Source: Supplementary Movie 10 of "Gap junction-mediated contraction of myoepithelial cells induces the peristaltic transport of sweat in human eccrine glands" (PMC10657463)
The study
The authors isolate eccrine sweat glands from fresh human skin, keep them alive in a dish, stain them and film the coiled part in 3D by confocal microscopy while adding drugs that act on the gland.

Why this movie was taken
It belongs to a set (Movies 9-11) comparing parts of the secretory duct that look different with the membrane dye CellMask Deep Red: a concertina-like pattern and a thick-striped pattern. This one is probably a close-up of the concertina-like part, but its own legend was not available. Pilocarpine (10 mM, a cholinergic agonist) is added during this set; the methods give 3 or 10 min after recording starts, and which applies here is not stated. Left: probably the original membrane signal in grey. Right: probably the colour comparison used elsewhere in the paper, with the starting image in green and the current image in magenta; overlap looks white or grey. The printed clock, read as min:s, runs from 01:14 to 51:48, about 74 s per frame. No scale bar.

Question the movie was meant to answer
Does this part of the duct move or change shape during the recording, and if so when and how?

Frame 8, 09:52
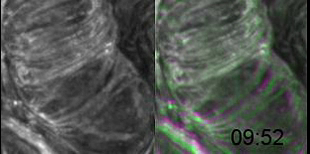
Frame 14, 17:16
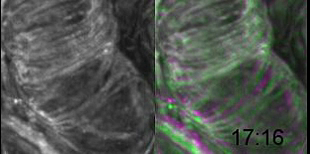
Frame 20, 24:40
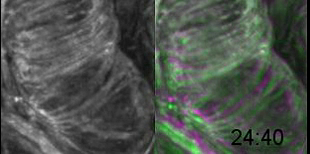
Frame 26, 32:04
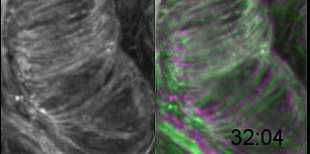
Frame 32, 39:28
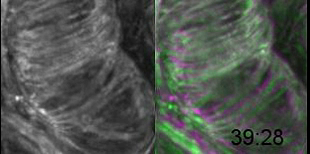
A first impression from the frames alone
The two sides of the same stretch recover unequally: the slit reopens while the opposite edge stays drawn in. Seen: the slit near the notch is almost closed at about 09:52-12:20, visible again by about 27-30 min and clearly open at 44:24-51:48. The lens-shaped gap at the opposite edge also narrows early, but by eye it stays narrower than at the start. The bright spot and bright wall segment there remain displaced toward the concertina stretch to the end. One length measure for the whole wall hides this difference. Inference: myoepithelial cells on one side may relax while those on the other hold tension, which would bend the tube around the notch instead of simply shortening it. Alternatives are fluid refilling the slit, whole-preparation drift, or a tilt of the tube.

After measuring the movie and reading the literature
One gland margin stays squeezed after contraction
In one filmed human sweat gland, both edges of a drug-contracted stretch lengthened again by about half, but one edge, beside a neighbouring duct that had widened, stayed about 12% narrower crosswise, which need not mean that its muscle-like cells held tension.

This is one gland in one recording. The test that would settle the matter, 3D registration of both edges, cannot be run on these renderings, and no second gland gave a usable baseline.

The movie shows a curved stretch of human eccrine secretory tube after pilocarpine. The first reader saw a slit beside the notch reopen while the opposite edge stayed drawn in, and suggested that muscle-like cells relax on one side and hold tension on the other.

The slit does close and partly reopen: its dark area falls by more than half and returns to about 70% of the start. The displaced bright spot is a poor witness. In Movie 9, a wider view of the same recording, tissue outside this tube also creeps up by about 4-8 pixels, so most of the displacement is shared drift.

Lengths between points on the tube do not depend on drift. Among 400 random pairs per side, along-tube shortening recovers by a fraction of 0.53 near the notch and 0.42 at the opposite edge, with overlapping intervals (0.45-0.59 and 0.25-0.63); Movie 9 reverses the order, 0.44 and 0.54. The two sides therefore cannot be told apart along the tube, although a modest difference is not excluded.

Across the edge they do differ. The notch side returns to its starting width, whereas the opposite side stays at about 88%, fraction -0.01, interval -0.39 to 0.12; Movie 9 agrees. This part of the observation is real in projection. It is mixed in detail: the lens banks partly separate again, the lens dark area grows, and one left-edge pair depends on the tracker.

What keeps that edge narrow is untested. Myoepithelial cells run lengthwise, and the lengthwise direction recovers similarly, which weighs against one-sided tension. The latticework excretory duct beside this edge widens on 4 of 4 chords, by 3-7% at peak, in keeping with excretory filling in Fig. 7. Pressure from it is plausible, but its core moves less than the wall and one chord nearly returns. Tilt is as hard to exclude: this edge rotates by up to 6.8 degrees.

The paper reports transient shortening and return. Fig. 6b marks pairs on both sides, but with the slit pair still short at 34 min, unlike the reader's pattern and my tracking; Fig. 6c and Fig. S1c pool pairs with wide spread. I found no report of one-sided recovery in this gland, though searches were few.

Verdict: slit reopening confirmed, held displacement mostly drift, crosswise asymmetry seen in one gland, differential muscle tone not supported.

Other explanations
1. One-sided sustained myoepithelial tension bending the tube (first reader). For: across-edge and area loss persist on one side. Against: the along-tube direction, in which these cells run (PMC5479532, opened), recovers similarly. Test needed: 3D edge strain with calcium and myoepithelial marker; cannot be run. About 10%.
2. Passive pressure from the excretory duct. For: 4 of 4 chords widen, roughly in the direction in which the margin narrows. Against: the duct core moves less than the bright wall; one chord nearly returns. Test needed: contact and timing in 3D. About 40% as main cause of the crosswise loss.
3. Tilt or foreshortening. For: the opposite edge rotates up to 6.8 degrees. Against: none direct; z-stack absent. About 35% as main cause.
4. Fluid refilling the slit. For: secretory lumen re-expands in another recording (Fig. 7f). Against: the slit was not shown to be lumen. About 10%.
5. Drift alone. Explains the spot, not the crosswise strain. About 5%.

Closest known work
PMC10657463 (source, opened): same recording, transient shortening with return, and excretory lumen expansion. Left as new: separation of along-tube and across-edge recovery by side, in one gland only.
PMC5479532 (opened): lengthwise myoepithelial cells on bent human secretory tubules; synchronous contraction proposed; fixed tissue, no recovery measured.
PMC12061121 (search abstract only): acetylcholine-evoked calcium in isolated sweat glands; no edge mechanics in the abstract.
PMC3963912 (search abstract only): time-lapse contractility of epididymal duct; different organ.

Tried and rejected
Raw bright-spot displacement as tension: drift. One similarity transform as full drift correction: 3.5 px late misfit. Lens dark area: threshold-sensitive and rising. Midline recovery: the two renderings disagree in sign. Left-edge pair: trackers disagree. Movie 5 as repeat: no baseline. My first submission called the finding an artefact and said no duct widening was measured; a check corrected both.

